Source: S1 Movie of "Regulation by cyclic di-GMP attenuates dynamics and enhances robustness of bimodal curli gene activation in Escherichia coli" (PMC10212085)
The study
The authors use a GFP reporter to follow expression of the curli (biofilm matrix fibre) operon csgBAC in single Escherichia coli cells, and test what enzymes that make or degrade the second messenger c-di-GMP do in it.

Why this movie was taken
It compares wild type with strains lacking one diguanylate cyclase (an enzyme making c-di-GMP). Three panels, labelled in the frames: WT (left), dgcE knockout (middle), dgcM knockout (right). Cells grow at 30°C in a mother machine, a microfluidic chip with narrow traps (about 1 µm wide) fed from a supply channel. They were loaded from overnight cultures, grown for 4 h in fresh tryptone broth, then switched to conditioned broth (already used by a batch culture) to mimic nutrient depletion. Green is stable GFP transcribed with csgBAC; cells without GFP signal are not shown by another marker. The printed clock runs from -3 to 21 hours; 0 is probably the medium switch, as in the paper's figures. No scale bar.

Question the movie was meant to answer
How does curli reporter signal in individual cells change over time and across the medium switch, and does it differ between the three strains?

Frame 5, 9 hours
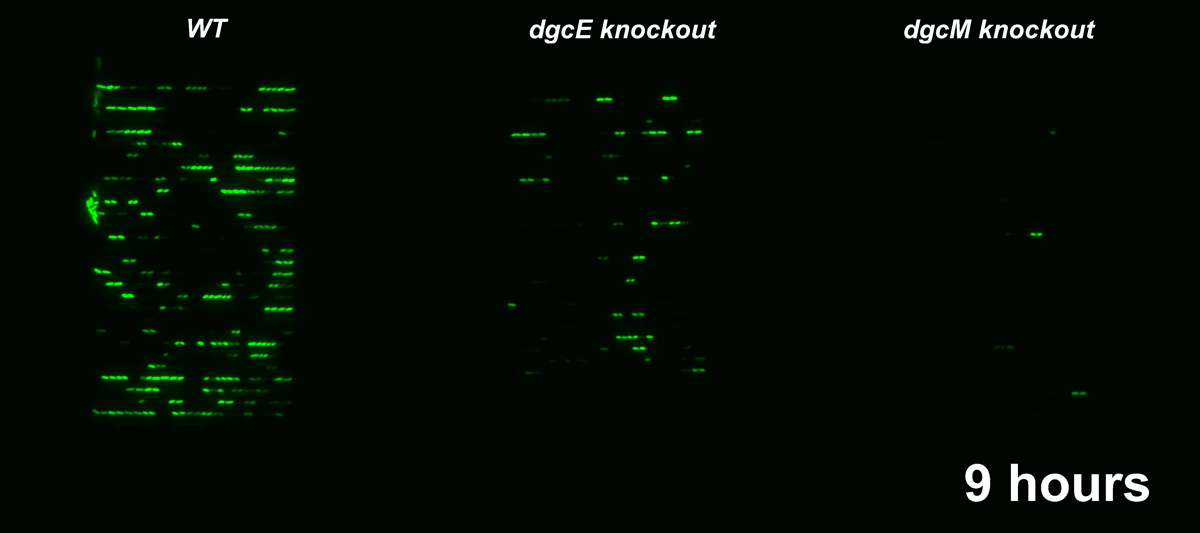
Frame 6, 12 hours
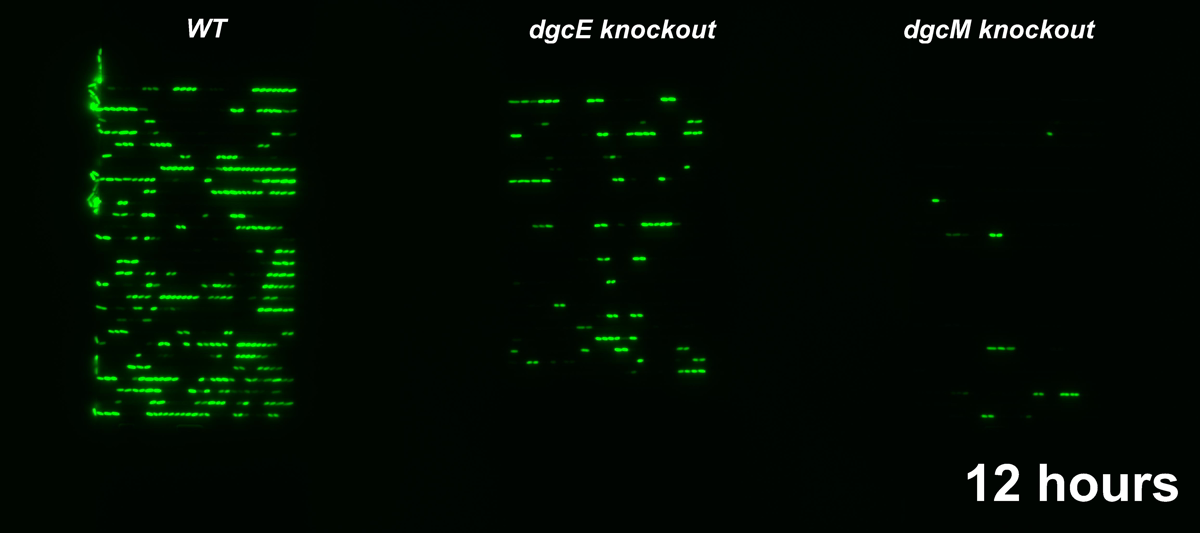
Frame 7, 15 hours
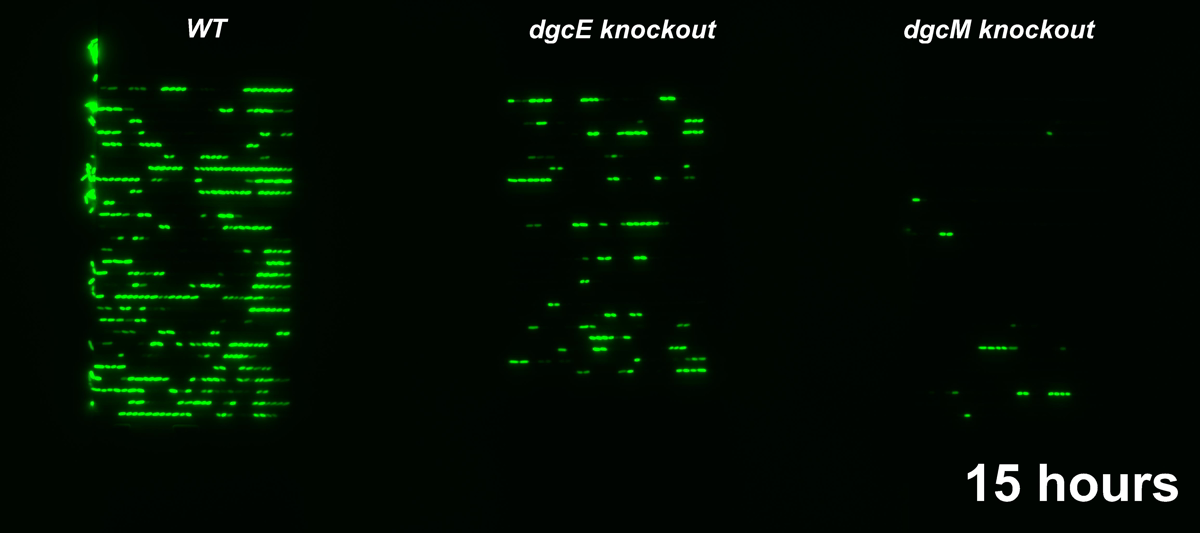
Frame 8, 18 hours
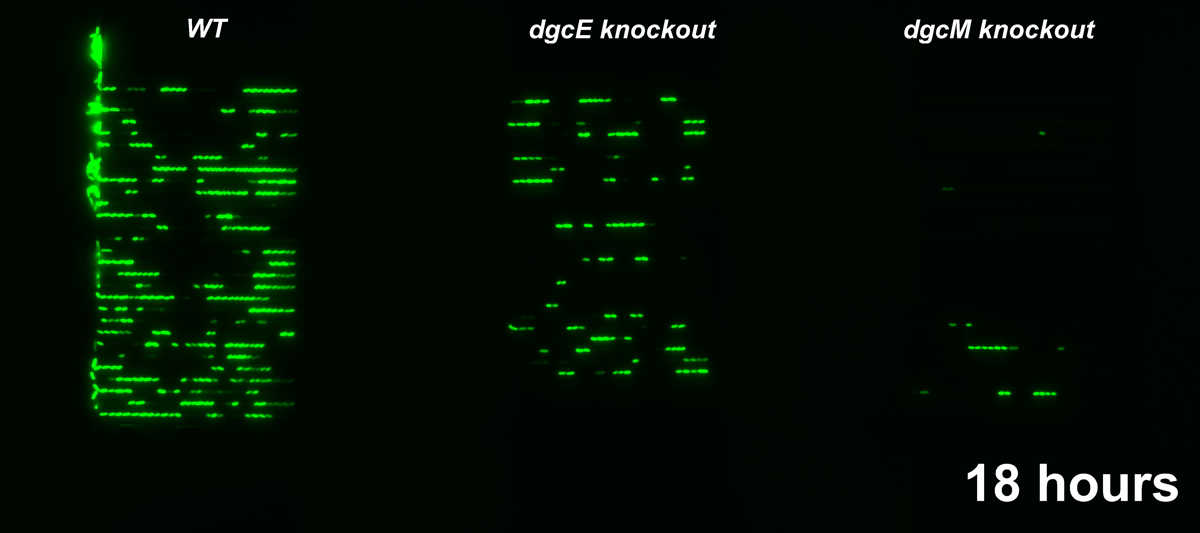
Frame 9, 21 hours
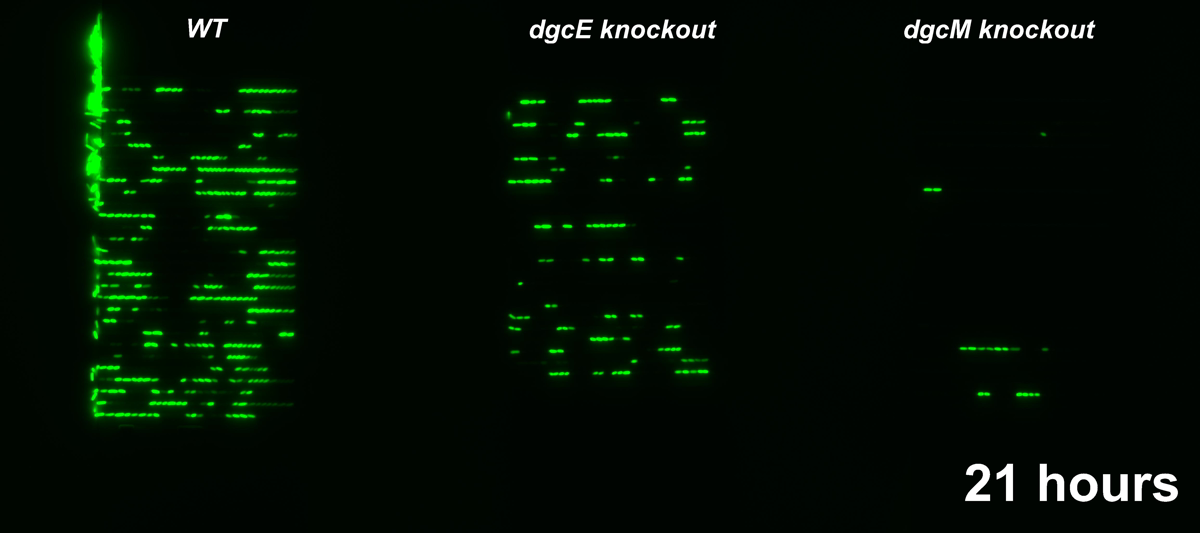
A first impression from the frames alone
Without DgcE fewer lineages switch on, but those that do reach near wild-type brightness. Frames: the dgcE knockout has only a couple of visible positives at -3 hours. From 9 hours it shows many short runs, several of which become as bright as wild-type runs while neighbours stay dark. Dim groups at 9-12 hours are bright later. Known: DgcE is a main c-di-GMP source that relieves PdeR's block, and its loss strongly lowers batch expression. Inference: in this device DgcE loss mainly changes the chance or timing of crossing a CsgD threshold, not the output once crossed. Either other cyclases suffice in some cells, or slow flow-fed depletion gives more time for rare crossings than batch entry into stationary phase. The display may saturate, so equal peak brightness is tentative.

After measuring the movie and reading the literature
Losing DgcE makes fewer cells switch curli on
Without the enzyme DgcE, fewer E. coli lineages turn on the genes for curli biofilm fibres, but the cells that do become about as bright as normal cells in this one recording, which the source paper already states as its own conclusion.

First, what could not be tested. The movie shows neither CsgD nor c-di-GMP, off cells are invisible, and no other movie contains the dgcE single mutant. Cause and threshold are therefore inference, and the counts come from one field of view.

Curli fibres are made by only some cells in an E. coli population. DgcE makes c-di-GMP, which relieves the block that PdeR places on the activator MlrA. The first reader saw that without DgcE fewer lineages light up, yet those that do look about as bright as wild type.

That holds. Lit length per visible trap (18 dgcE, 29 wild-type rows) is about a third of wild type at 9 h (0.093 against 0.255) and just over half at 21 h (0.218 against 0.379), with bootstrap intervals below equality at every frame and threshold. Of the lit dgcE runs, 11 of 25 at 9 h and 29 of 46 at 21 h reach the wild-type median brightness.

Some measurements went the other way. Summed light including the halo is 7-14% lower in dgcE, significantly so at 12 and 21 h, and the median cell peak at 9 h is lower, 177 against 206. Subtracting local haze removes the difference in summed light (444 against 476 at 9 h, p = 0.51; 664 against 593 at 21 h, p = 0.11), and isolated runs agree. Most peaks are clipped from 12 h, so the movie excludes a large drop in on-level but allows roughly 20%.

The authors' unclipped data carry the interpretation further. S7 Fig shows a small dgcE positive bump near the wild-type position at 9 h, and flow cytometry shows fewer positives in every condition, with the macrocolony positive peak in the same place. Compensation by other cyclases and the role of slow depletion remain untested; the quadruple mutant also activates, so this network is not strictly needed.

The paper says so itself: deletions do not change levels in positive cells 'but rather change the probability' of activation, and individual cells of all strains activate in the device. The group's 2025 paper, which I opened, again finds low expression without dgcE in planktonic culture. The finding is real but already published by its source.

What is left is a narrowing of the deficit after 9 h, which no microfluidics figure plots for dgcE. The ratio rises by 0.21 (0.01 to 0.38), but only one trap in each strain is first lit after 12 h. Growth of clones already lit, while wild type has plateaued, may explain it as well as delayed switching. I score it low.

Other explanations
1. Equal brightness is display clipping. FOR: 62-64% of cell peaks clip in both strains at 12 h. AGAINST: equality also in isolated runs at 9 h, and in never-clipped runs at 9 h (143 vs 120, p=0.40, n=16 and 39; this subset is selected by brightness so is weak); S7 Fig agrees. Probability that on-level differs by more than 30%: 0.1.
2. Fewer cells loaded. AGAINST: normalised per visible trap, dark gaps between lit runs, dominant negative peak in S7 Fig. Per-trap occupancy cannot be measured. Probability 0.05.
3. Delay with no lower final fraction. FOR: ratio rises 0.21 between 9 and 21 h, interval 0.01-0.38. AGAINST: still below 1 at 21 h; overnight flasks stay at 6%. Probability 0.15; a mixture is likely.
4. Other cyclases suffice in some cells, or slow depletion permits rare crossings. Untested in this movie. The authors accept other enzymes may act while DgcM/PdeR is present, see activation with all four enzymes deleted, and ascribe differing absolute fractions in the device to growth conditions.

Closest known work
PMC10212085 (source; opened): same strain, device and conclusion, with unclipped distributions; stops dgcE at 9 h. PMC12713406 (same group, 2025; opened, passages): dgcE and dgcM deletions nearly abolish csgBA expression in planktonic culture; dgcO, csrD and dgcC deletions lower it; bimodality does not need second-messenger signalling; the passages read use flow cytometry and a plate reader. PMC4511525 (bistability model; search abstract only, not opened). Left as new: only the dgcE/WT on-length ratio after 9 h.

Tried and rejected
Late peak intensity as a test of on-level: rejected, most peaks clip. Raw halo-inclusive sum: dgcE came out lower; local background subtraction and isolated runs removed the difference, so it is attributed to haze in the crowded WT panel. Never-clipped runs: weak, selected by brightness. Counting off cells: not possible in dgcE, median trap level 5-7 against background 5. Lineage tracking at 3 h spacing: not reliable, so new onsets and clone growth are not separated. S2 WT as a replicate: rejected, identical pixels. Raw dgcM counts in a check not used: the crop includes part of the clock.

